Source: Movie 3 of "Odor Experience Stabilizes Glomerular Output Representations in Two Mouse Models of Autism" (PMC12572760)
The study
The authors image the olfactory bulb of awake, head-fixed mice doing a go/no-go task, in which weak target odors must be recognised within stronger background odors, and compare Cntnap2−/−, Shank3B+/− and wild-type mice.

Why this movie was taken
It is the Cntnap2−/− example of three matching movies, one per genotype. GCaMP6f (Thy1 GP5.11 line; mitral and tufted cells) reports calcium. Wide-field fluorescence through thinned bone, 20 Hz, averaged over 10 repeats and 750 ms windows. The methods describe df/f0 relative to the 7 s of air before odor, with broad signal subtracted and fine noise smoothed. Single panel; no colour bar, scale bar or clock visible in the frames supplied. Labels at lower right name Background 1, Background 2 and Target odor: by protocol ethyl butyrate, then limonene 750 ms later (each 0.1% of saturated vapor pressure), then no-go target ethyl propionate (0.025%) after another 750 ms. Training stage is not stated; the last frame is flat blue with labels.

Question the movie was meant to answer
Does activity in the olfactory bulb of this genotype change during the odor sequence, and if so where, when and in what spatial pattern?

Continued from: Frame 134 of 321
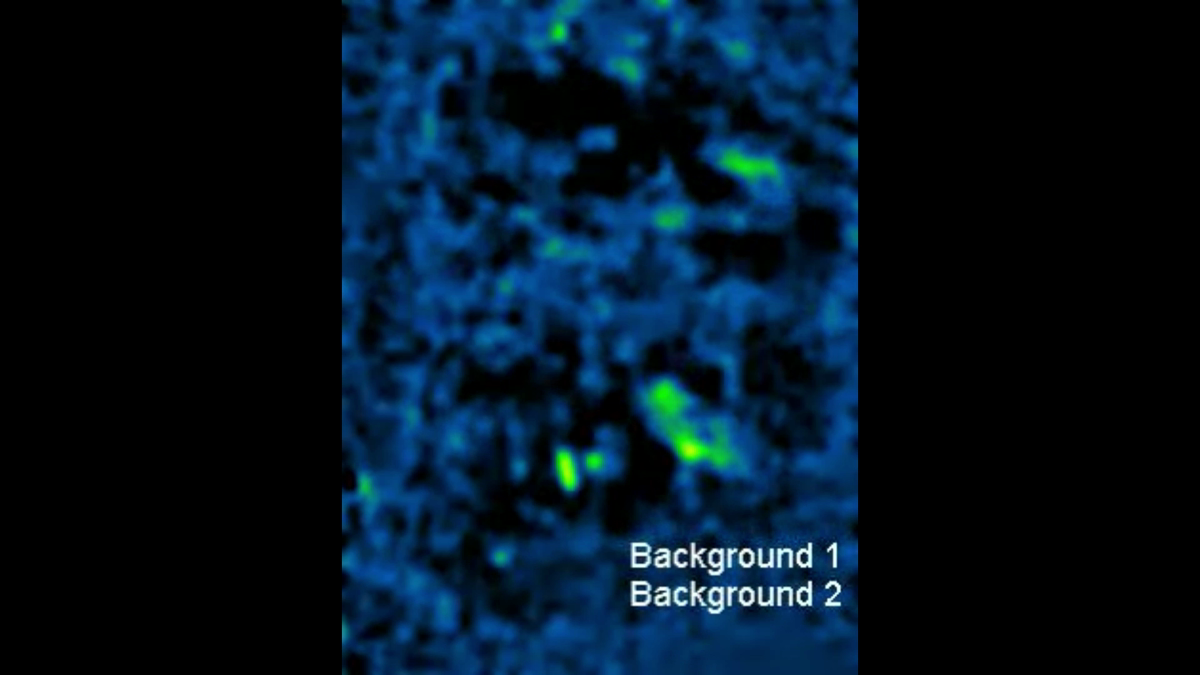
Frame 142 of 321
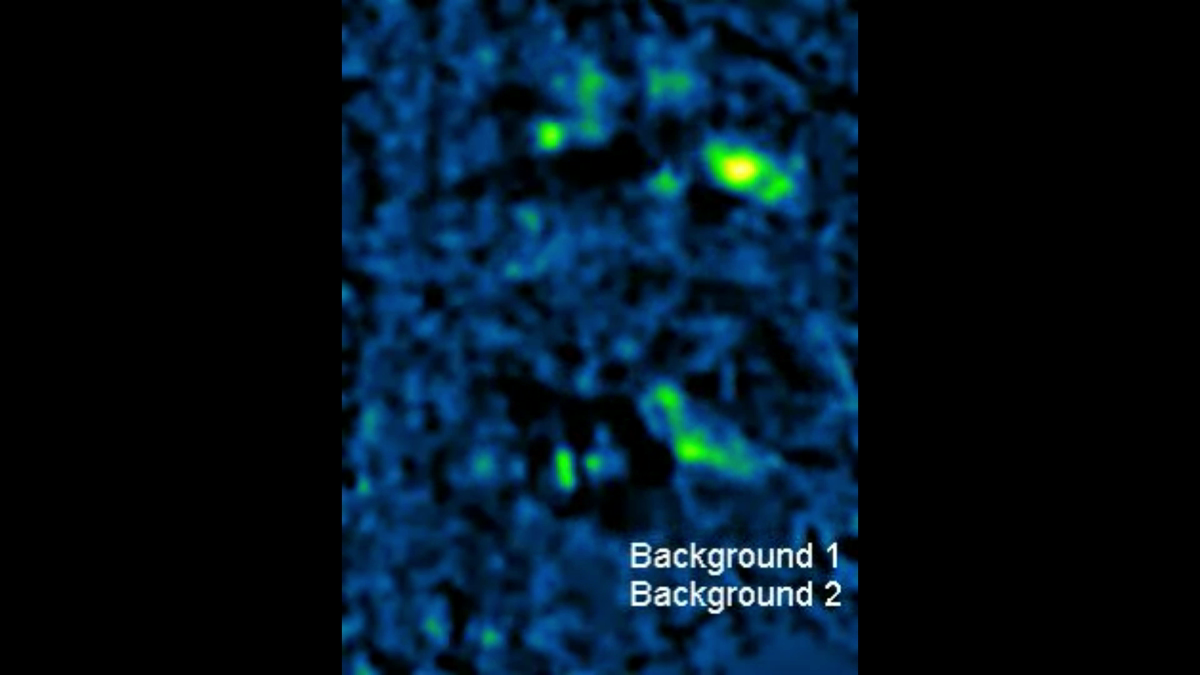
Mitral and tufted cells in the upper half switch from suppression back to excitation while both background odors are labelled. The surviving focus reaches its weakest around frame 137, strengthens by 138, and by 142 is brighter and broader than at 134. A compact spot emerges by 141, and by 142 fainter patches appear where calcium had been low. The earlier decline there was therefore not steady receptor adaptation; renewed input is probably overcoming local inhibition.

Limonene could be supplying that input, at a delay resembling the first odor response, perhaps adding to ethyl butyrate drive in shared glomeruli. However, this half also rebounded after dips before odor, and the opposite group mostly dims until 139, then firms only slightly. Sniffing, arousal or slow blood-flow changes thus remain alternatives.

The lower streak peaks around 137–141 and drops as the upper half recovers, repeating its pre-odor behaviour. That favors a vessel; its neighbouring spot also weakens, making it a poor limonene candidate.

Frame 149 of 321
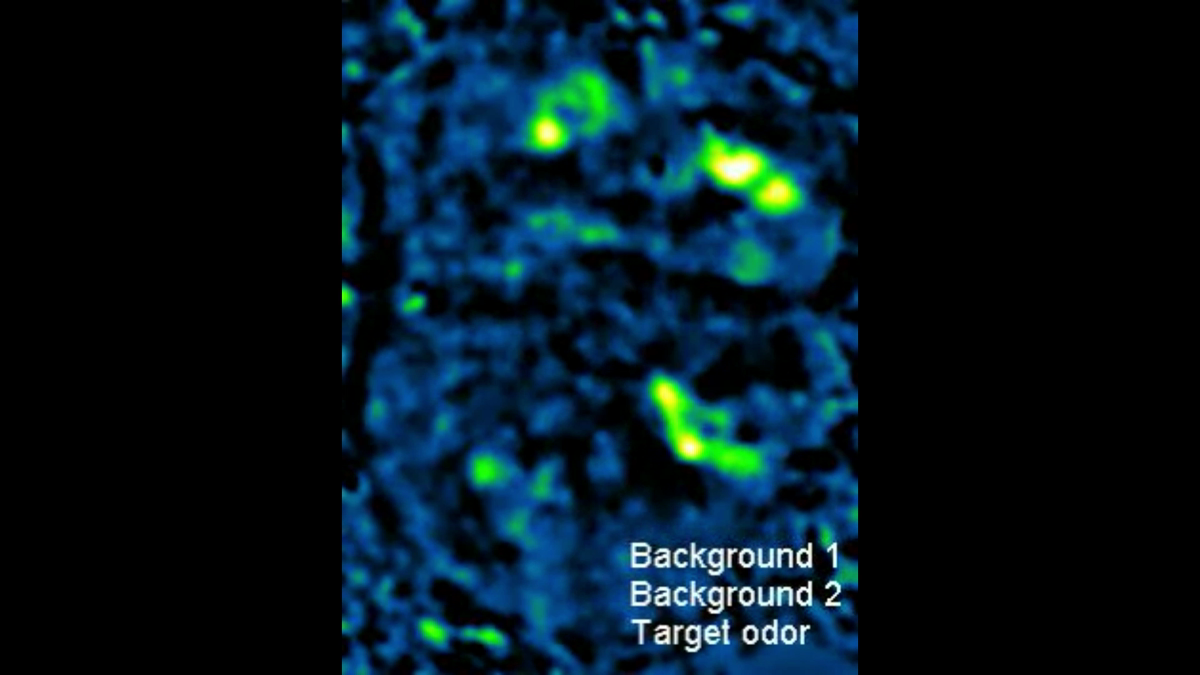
Mitral and tufted cells rebuild a strong glomerular map on both sides of the presumed midline, mostly before the target is labelled. In the upper half, the dominant group strengthens and resolves into two foci by 147, while the compact spot brightens beside a broad patch, apparently where the earlier cluster collapsed. The opposite group, which had only firmed slightly, now brightens along its whole chain, and a separate focus is back by 145.

This bilateral recovery fits renewed odor drive better than a one-sided rebound, since the opposite chain took little part in the pre-odor bursts. Limonene may contribute: the recovery began about 0.5 s after its label, close to the delay of the first response, so it could be adding to ethyl butyrate input in shared glomeruli. But the upper patch again returns at nearly the spacing of the pre-odor bursts, about 0.8 s, which is close to the interval between labels. A slow sniffing or arousal rhythm could therefore re-amplify the ethyl butyrate response just as well. Ethyl propionate is unlikely to have started it, because most of the rise precedes its label. The earlier narrowing was at least partly reversible.

The lower streak disappears by 147 as glomeruli strengthen, again fitting a vessel. Margins brighten too, so movement or blood flow may contribute.

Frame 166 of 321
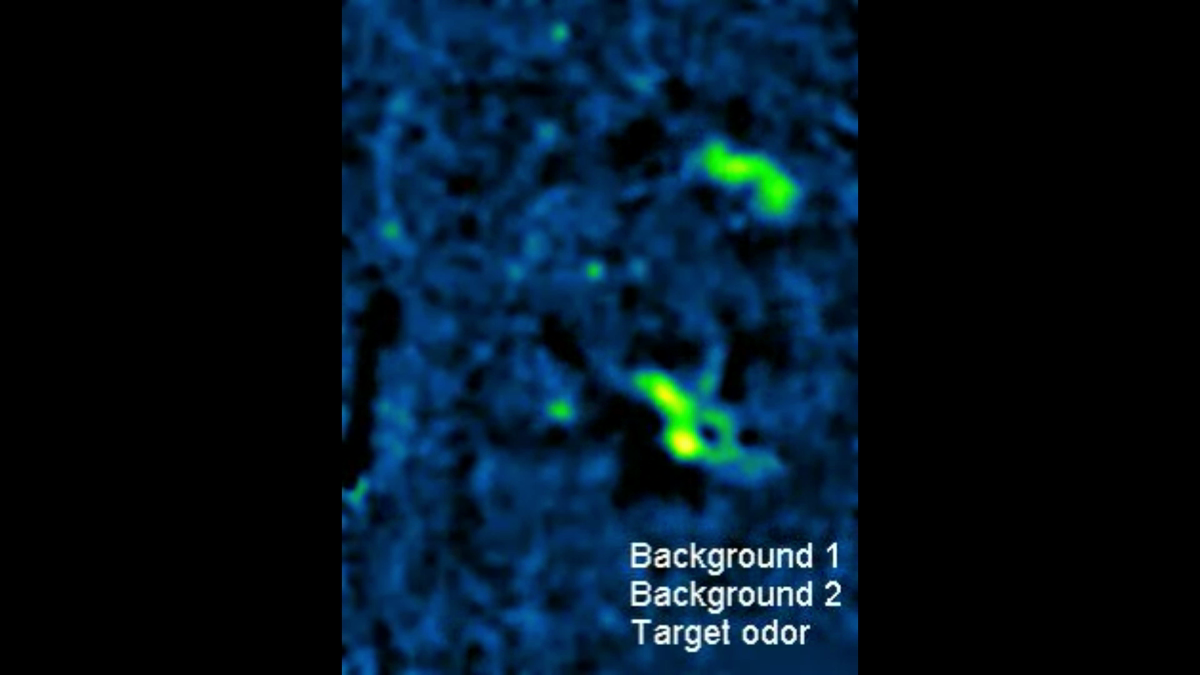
Mitral and tufted cells narrow the bilateral map again, keeping the same paired glomerular groups that outlasted the first decline. In the upper half, the compact spot weakens from about 151 and the broad patch from 157; they leave traces at 163 and are almost gone by 166. The brighter pair beside them holds through 155, then dims. The opposite chain peaks near 155 and stays strong while its outer branch and the separate focus fade. A fainter lower focus, farther from the midline and lit around 147-160, fades too.

This repeated order suggests that weakly driven glomeruli drop out first, through local inhibition, receptor adaptation or reduced sniff-driven input. The second map largely reused the first's glomeruli, as expected if a slow sniffing or arousal rhythm, like that behind the pre-odor bursts, re-amplified ethyl butyrate's response, though limonene could have added to it.

No strong new group follows the target label. Ethyl propionate may share ethyl butyrate's glomeruli and help sustain the survivors, or its response may still be coming. Tissue margins flare at 155 and quiet by 160, so movement probably contributed little to the survivors.

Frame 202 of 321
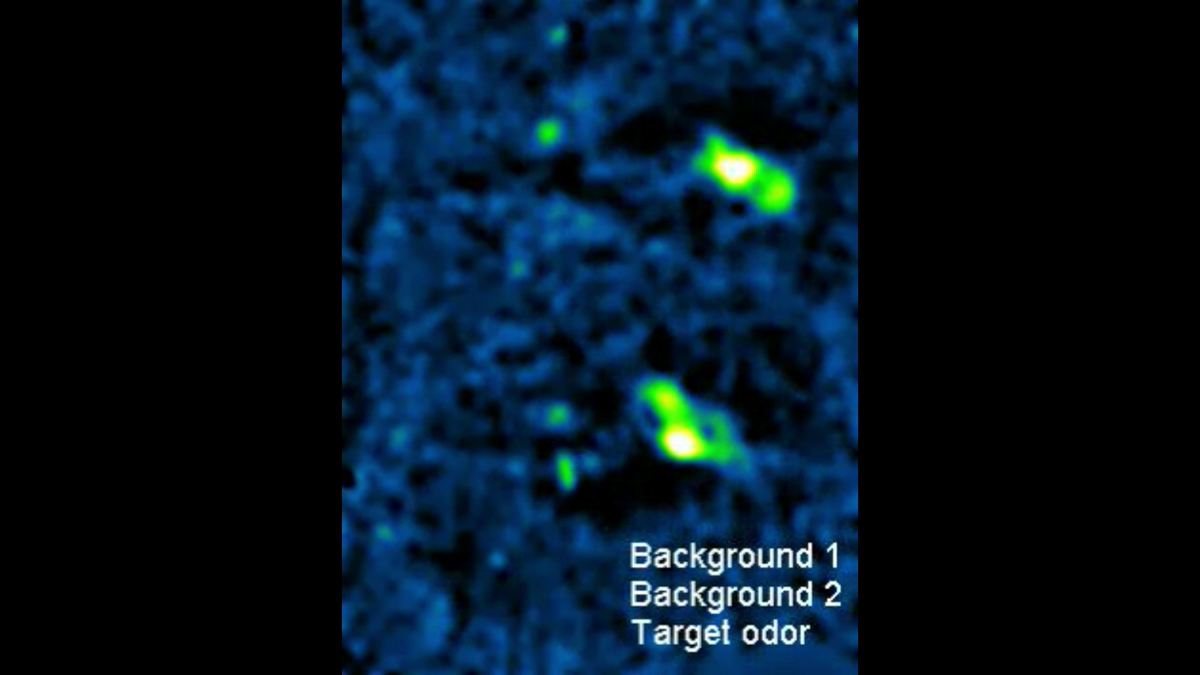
Mitral and tufted cells in the two core foci rebound to calcium as strong as any since the target label, while several neighbours recover only partly. The cores get there differently: the upper one brightens from about 170 and holds, while the lower chain sinks to a low at 178-184, then recovers from 187. Both are intense at 196-202. The outer focus of the upper pair sinks and recovers with the lower chain, not with its own core, so local inhibition or glomerulus-specific input explains the difference better than unequal airflow between bulbs.

Such late strength argues against lasting receptor adaptation in these cores. Ethyl propionate may add input to shared glomeruli. Small spots near the presumed midline and beside the lower chain light up between about 160 and 185, overlapping the delay expected for the target. Spots in both places were bright before odor, however, and these fade while the target label stays, so they are weak evidence for a target map. The broad upper patch returns faintly near 175, more strongly at 196 with its compact neighbour, and vanishes by 202; the isolated lower focus seen near 155 returns from 185 to 198. Slow sniffing or arousal changes probably modulate sustained odor drive.

The dark surrounds fit lateral inhibition or broad-signal subtraction. The lower streak persists beside strong glomeruli at 202, so its earlier alternation was not consistent, though its shape still suggests a vessel.

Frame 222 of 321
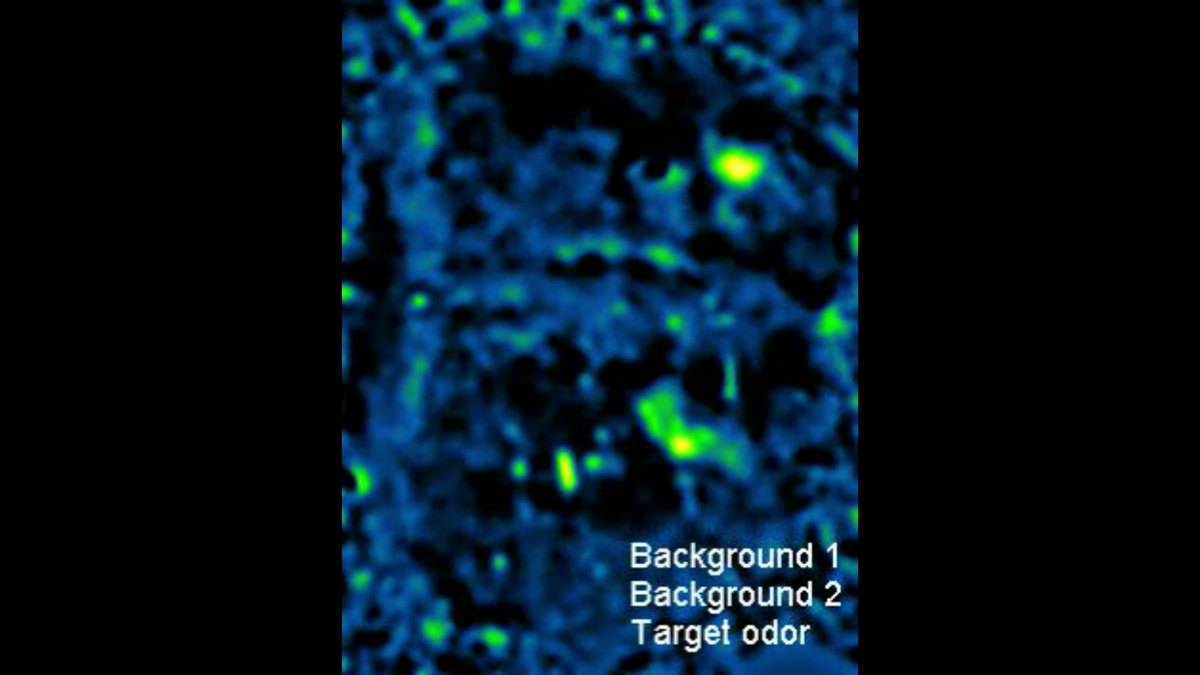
Mitral and tufted cells in the persistent glomerular groups start to wind down, again losing their weaker members first. The dominant focus of each group stays intense through frame 212. The outer focus of the upper pair fades from soon after 202 and is nearly lost by 220, leaving one core, while the lower chain's branch toward the midline dims over the same period and its ring-like side branch merges into a smoother band. The compact upper spot, already fading from 202, is gone by about 215. Weaker sniff-driven input, receptor adaptation or local inhibition could cause this, and no target-specific group has emerged.

A second process appears from 212 and is strong by 219-222. Tissue margins, a thin line near the presumed midline and the lower streak brighten beside dark bands, across areas with no odor map. These paired edges fit tissue movement or altered blood flow better than glomerular firing. Delayed vessel dilation after sustained activity, known from other bulb studies, may contribute, so the widening upper dark area cannot be read simply as neural inhibition.

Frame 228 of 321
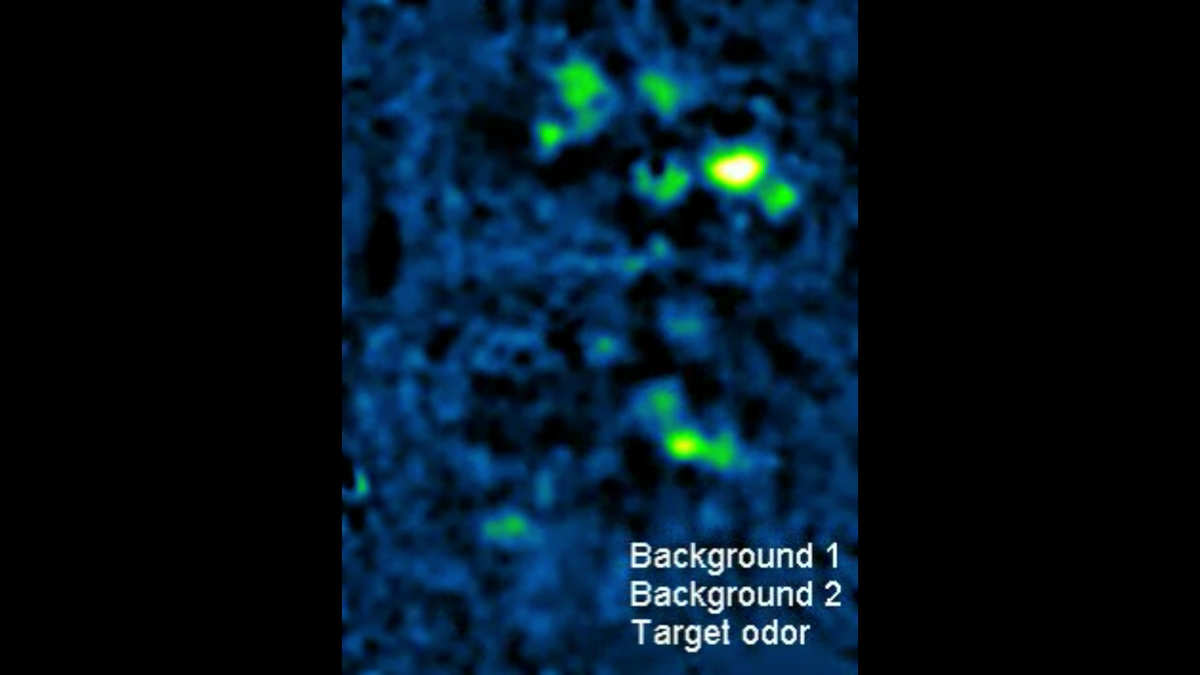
Mitral and tufted cells in the upper half reverse their wind-down and rebuild a multi-glomerular map, so the decline I described at frame 222 was brief. The dominant focus brightens from 224, then weaker members return: by 226 its outer neighbour and foci within the dark area reappear, and by 228 these form a broad patch with compact spots on either side. Their return in roughly the earlier places suggests that renewed odor drive, probably sniff- or arousal-modulated, again overcomes local inhibition, and argues against lasting adaptation.

The opposite chain has not followed yet. Its core merely persists and its branch toward the midline stays weak, so the two groups are for now unequally driven or inhibited.

Margins, the midline line and the lower streak fade largely together by 226, supporting a transient movement or vascular event that probably distorted the map at 222. No clear target-specific group emerges. The faint spot in the lower half at 228 is not new: it lies where a focus appeared near 155 and again at 185-198, each time as the upper patch was lit for part of that period, so it is probably a recurring glomerulus.

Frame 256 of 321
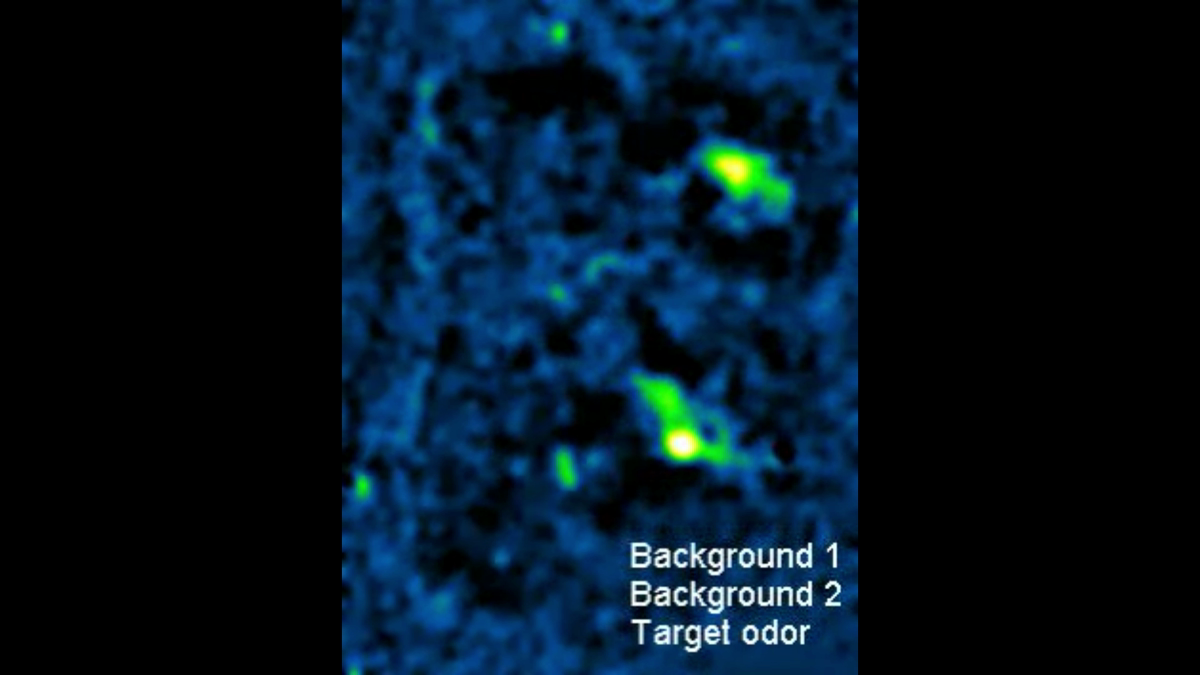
Mitral and tufted cells keep the two core glomerular groups active while weaker members drop out on both sides of the presumed midline. The lower chain follows the upper rebound after a short lag of about 0.15 s: its core and midline branch brighten from 230, and its ring-like arm is back by about 240. Local inhibition, different receptor sensitivity or unequal airflow could explain the lag.

The recurring lower spot strengthens and persists through 242, briefly gains neighbours, and then fades with the upper broad patch between 242 and 247. Their roughly mirrored positions suggest matching glomeruli that lose shared, sniff-driven input together, and the compact upper spot has a similarly mirrored partner among those neighbours. Ethyl propionate cannot be separated from the backgrounds as the source. The compact upper spot lingers to about 254.

By 256 the upper core dims and calcium dips at the old patch site, fitting outlasting inhibition or blood flow. The lower streak's return then again suggests a vessel.

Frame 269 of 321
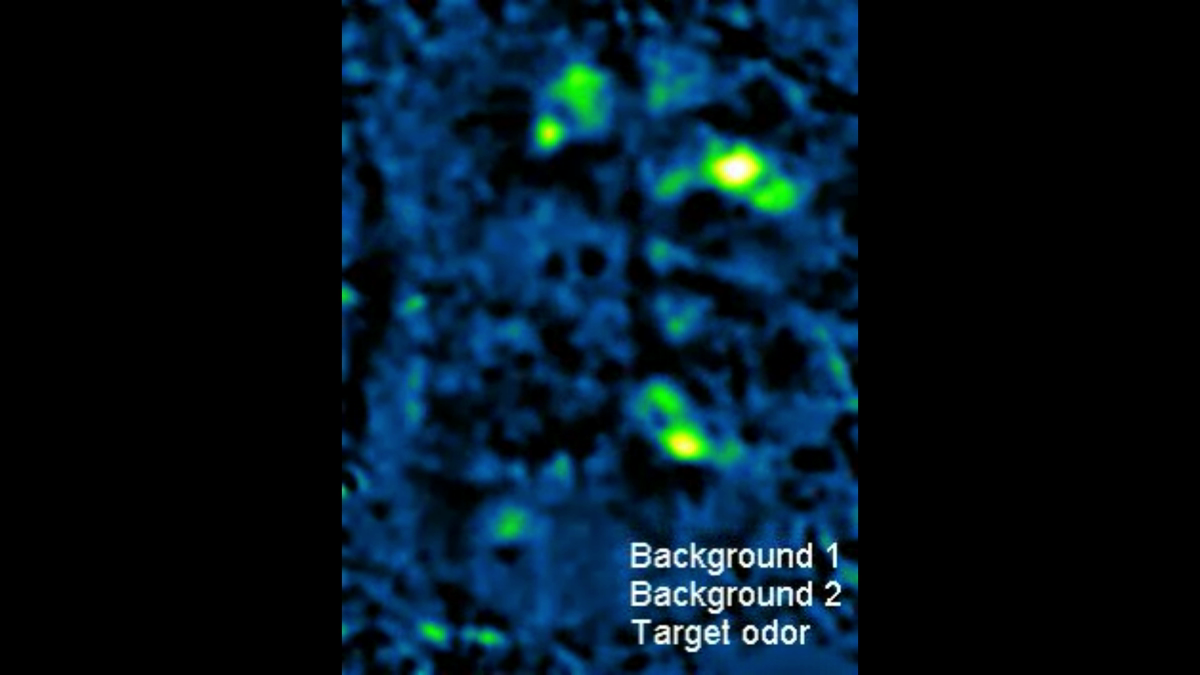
Mitral and tufted cells in the upper half rebuild their multi-glomerular map from the core that survived the last narrowing. The core strengthens from 258, and a small focus on its inner side firms by 265. The compact spot then emerges at 263-265, ahead of the broad patch, which is faint at 267 and strong by 269. Because this spot also tended to outlast the patch in earlier declines, its glomerulus probably has a lower effective threshold, through stronger receptor input or weaker local inhibition, as shared drive rises and falls.

The lower isolated focus returns at 269 with the patch, supporting the mirrored pairing suggested at 256 and a sniff- or arousal-modulated odor input reaching both bulbs. Yet the lower chain's core dims and its midline branch becomes ring-like, so local inhibition or airflow still differs between sides. No clear target-specific group appears.

Margin streaks flare from 260 and partly subside by 269, suggesting movement or blood flow; the lower streak's fading as the patch returns again fits a vessel.

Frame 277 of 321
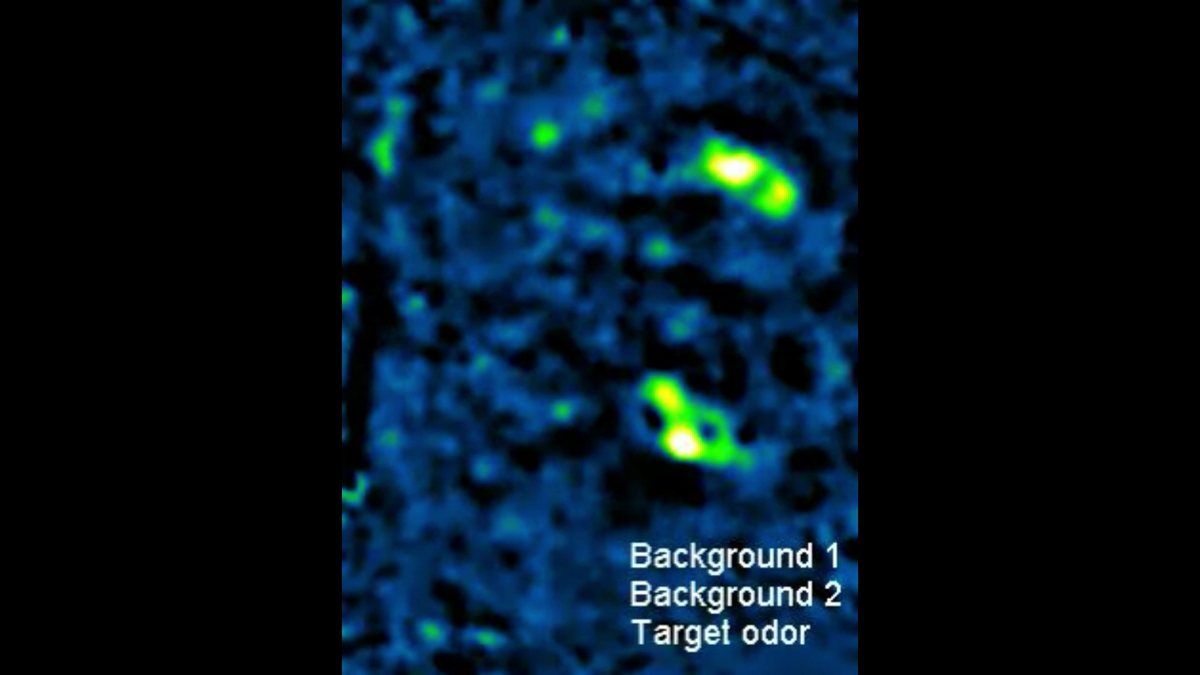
Mitral and tufted cells narrow their map to the two core glomerular groups again, but this time the cores strengthen or hold as the weaker members drop out. The upper broad patch and the isolated lower focus peak together around frames 271-274 and are almost gone by 277, which supports their pairing. The compact upper spot outlasts the patch again, fitting the lower threshold suggested at 269. Meanwhile the outer focus of the upper pair brightens by 273 and holds, and the lower core, midline branch and ring-like arm intensify through 277, reversing the dimming I noted at 269.

A fall in shared sniff-driven input would probably weaken all of them, so it cannot be the whole story. Strong glomeruli may be recruiting periglomerular, short-axon and granule inhibition that silences weaker ones, though broad-signal subtraction could mimic this contrast. The patch drops in two steps over about 0.1 s, nearly as fast as when earlier bursts ended. That may be quicker than GCaMP6f decay alone allows, so the subtraction probably sharpens it here as before. No target-specific group emerges.

